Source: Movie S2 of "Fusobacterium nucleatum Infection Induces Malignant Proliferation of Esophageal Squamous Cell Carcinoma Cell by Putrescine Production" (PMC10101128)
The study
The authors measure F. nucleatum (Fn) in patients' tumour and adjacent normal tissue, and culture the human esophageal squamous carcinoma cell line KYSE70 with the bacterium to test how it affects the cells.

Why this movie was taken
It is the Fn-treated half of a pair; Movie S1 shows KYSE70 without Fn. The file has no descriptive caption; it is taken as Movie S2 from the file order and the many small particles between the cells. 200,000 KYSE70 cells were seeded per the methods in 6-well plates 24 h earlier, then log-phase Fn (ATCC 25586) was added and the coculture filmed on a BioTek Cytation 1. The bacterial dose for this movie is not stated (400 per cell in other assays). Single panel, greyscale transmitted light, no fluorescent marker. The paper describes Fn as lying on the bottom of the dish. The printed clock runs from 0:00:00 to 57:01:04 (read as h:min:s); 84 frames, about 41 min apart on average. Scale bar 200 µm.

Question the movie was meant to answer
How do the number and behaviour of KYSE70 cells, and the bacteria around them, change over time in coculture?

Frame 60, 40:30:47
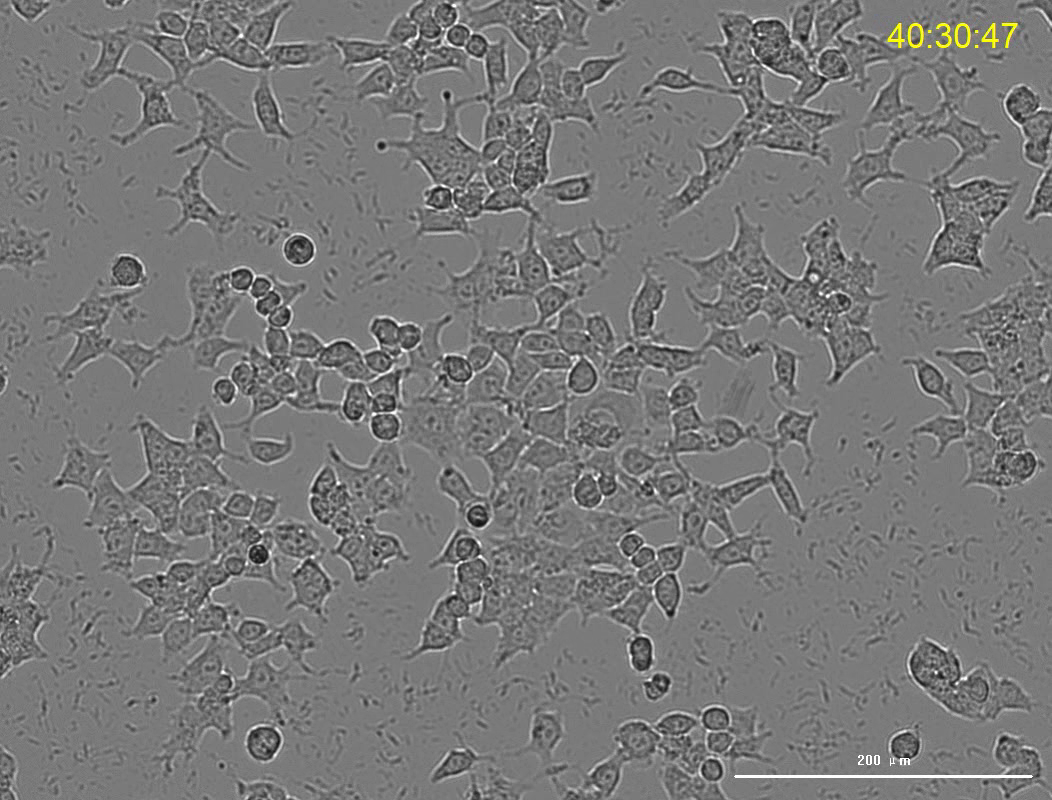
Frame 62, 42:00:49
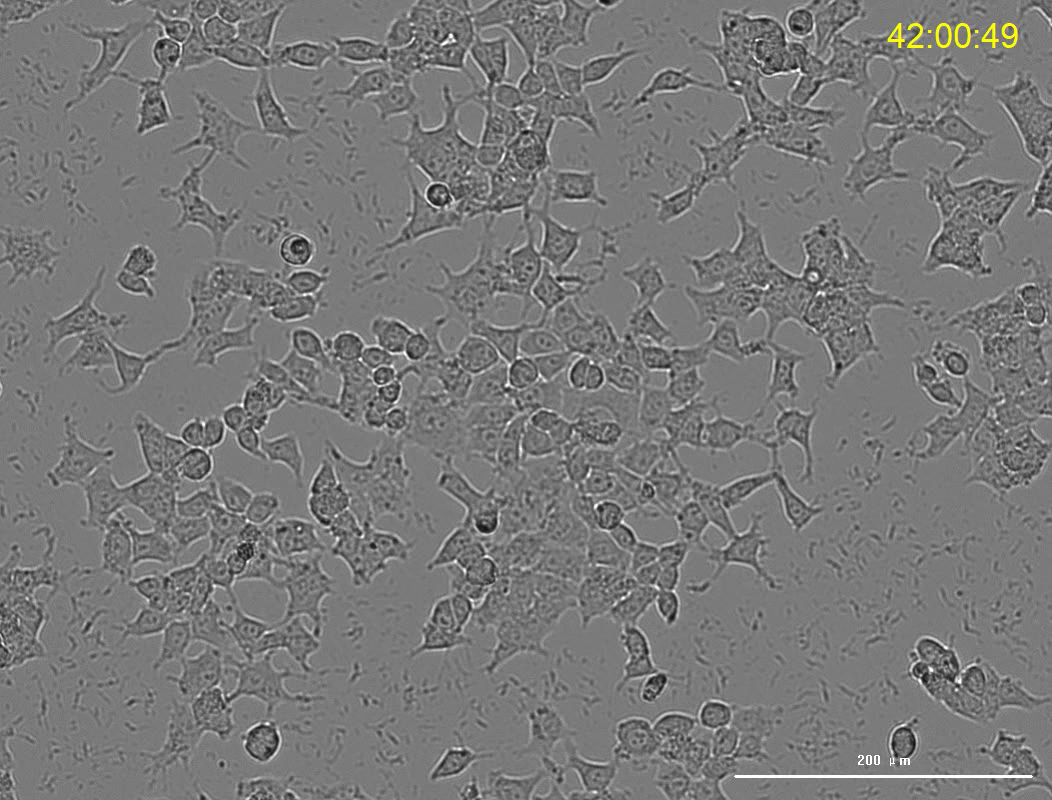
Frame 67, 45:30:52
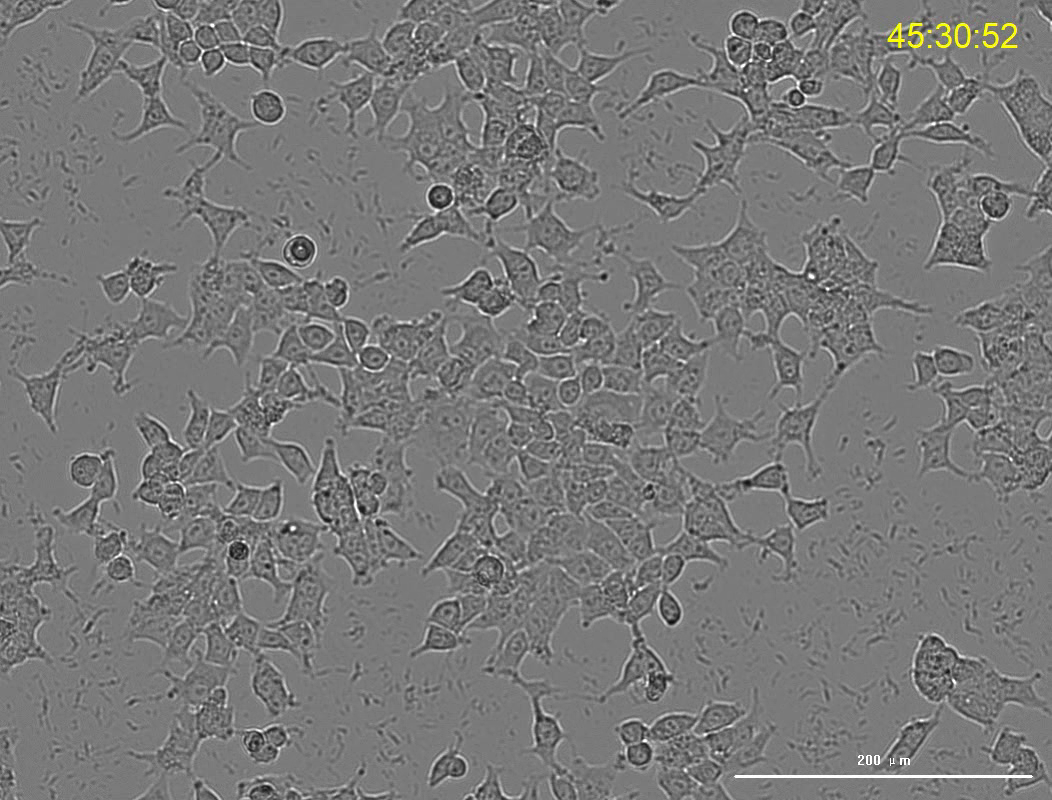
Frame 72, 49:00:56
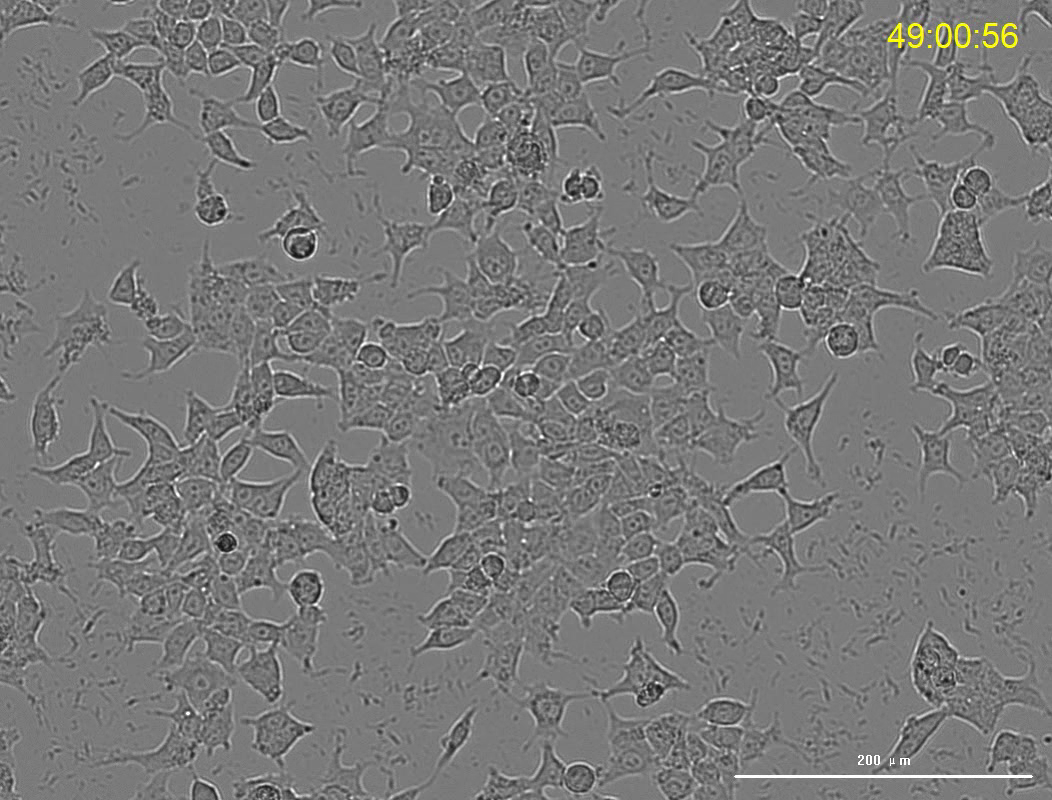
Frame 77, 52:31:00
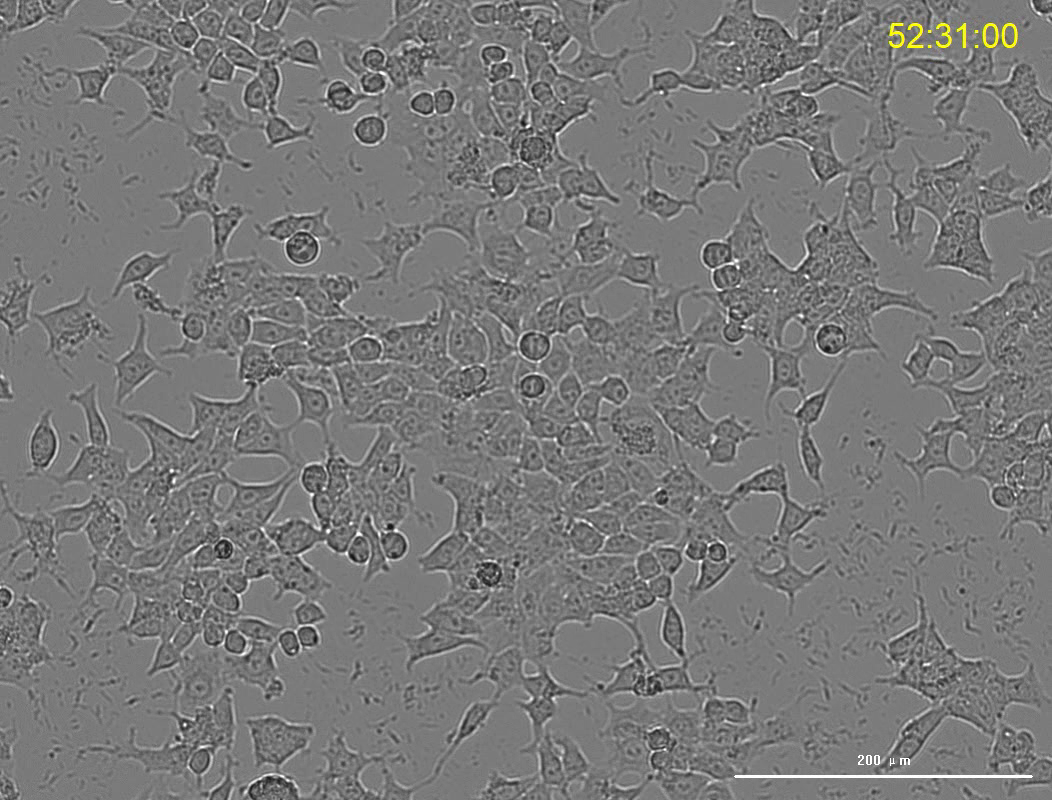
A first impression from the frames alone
The bacterial clump goes almost wholly to one daughter at division. Seen: the bead-covered cell rounds, splits by 41 h, and at 42 h one touching daughter is beaded and the other smooth. The difference lasts for hours, and the clump is later drawn out as one coherent mass. Inferred: bacterial load is inherited unequally because the clump sits at one pole and does not disperse at mitosis. Dilution by division would then leave a few heavily loaded cells and many clean ones. This is one division only.

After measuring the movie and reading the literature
One division: bacterial clump stays with one daughter
In one division of a cancer cell carrying what look like bacteria, the clump stayed visibly with one daughter for about five and a half hours while its sister looked clean, and the loaded daughter then crawled off with the clump trailing behind.

First, what could not be shown. The clump is not visible on the outline of the dividing cell at frame 60, so it was not followed through mitosis. There is no label to say whether rods lie inside or outside the cell, and rods per daughter could not be counted. Of four rod-carrying divisions followed, one was clearly one-sided.

In that one, a KYSE70 cell crawls through a patch of rods between frames 30 and 42. The patch empties and a beaded clump appears on the cell. At frames 55-56 the clump lies outside the complete rim of the rounded cell, which fits the paper's stained cell with extracellular rod tufts. The cell divides at frame 61. From 62 to 70, about five and a half hours, one daughter is beaded and the other smooth by eye. The loaded daughter then crawls away and its clump remains as one mass on a strand to the end of the film. Blebbing is unlikely: another beady pair in this movie is smooth one frame later.

The measurements are weaker than the pictures. The beaded site is the more textured in 13 of 13 frames from 63 on, but only 3 exceed the largest ratio among unloaded sisters in the same movie, and 6 exceed that in the control movie. The beaded site is hardly more textured than ordinary control cells, and with a larger disc is less so. Two other measures failed. In a second rod-carrying division the measure pointed against my visual reading.

So unequal inheritance is a fair reading of one division, not a rule. The first reader's mechanism, a clump at one pole that does not disperse, is plausible and untested. A neighbour's beads touch the mother at 58-59 and could have contributed. The consequence, a few loaded cells and many clean ones, is not supported: other divisions leave beads on both daughters, and cells keep gathering rods.

My preferred view is that a sticky aggregate acts as one particle, which must go to one side, and can later be left trailing. The principle is known. Macrophages carrying fused yeast phagosomes pass all cargo to one daughter more often than chance, and later extrusion is common; aggresomes also go to one daughter. The source paper mentions rods vanishing with movement and division but not where they go, and none of its four figures shows a division. What remains new is a single unlabelled example with Fusobacterium on a tumour cell.

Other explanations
1. Internalised mass (one vacuole) passed to one daughter and later shed, about 17%. For: Fig. 3A shows intracellular rods; a fused phagosome behaves so in macrophages. Against: clump outside the rim at 55-56, projecting rods.
2. Beads at 62-63 come from the neighbour below or are re-gathered after division, about 15%. For: the mother touches the neighbour's beads at 58-59 and shows none on its outline at 60. Against: one daughter is already grainy at 61 and the pair stands clear of the neighbour by 62.
3. Post-mitotic blebs or ruffles, about 5%. For: another S2 division has beady daughters at frame 55. Against: those are smooth one frame later; these beads last over 20 frames and separate from the cell body.
4. Debris or a degenerating daughter, about 3%. Against: a normal-looking cell body migrates from under the clump (frames 70-75).

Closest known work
Nearest: PMC2535564 (opened): time-lapse of dividing macrophage-like cells carrying Cryptococcus or beads. Same: all cargo to one daughter ('Outcome I') because phagosome fusion makes it one unit; later extrusion is common. Differs: intracellular yeast, phagocytes, many divisions against a chance model. Left as new: only one example with a bacterium on an epithelial tumour line, probably as an external clump.
PMC1750924 (opened): aggresome inherited by one daughter. Same: one mass, one side. Differs: host protein at the centrosome.
PMC4936369 (opened): clustered intracellular Salmonella blocks cytokinesis. Differs: here division completes.
PMC2946958 (abstract only): Theileria is shared between daughters; opposite outcome.
The searches made returned no report of Fn clumps passing to one daughter.

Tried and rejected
Texture in hand-placed discs: confounded by cell rims. Counting bead-like extrema: 9.9 versus 7.5 per disc, controls 7.9 with sister differences up to 3. Rim-avoiding texture: consistent direction but mostly inside the range of unloaded sisters, and it contradicts my visual reading of the second division (frames 56-58, lower daughter higher). First run of the counter printed nothing. Automatic division finding gave many false pairs, so there is no population frequency. Template tracking fails after frame 79.

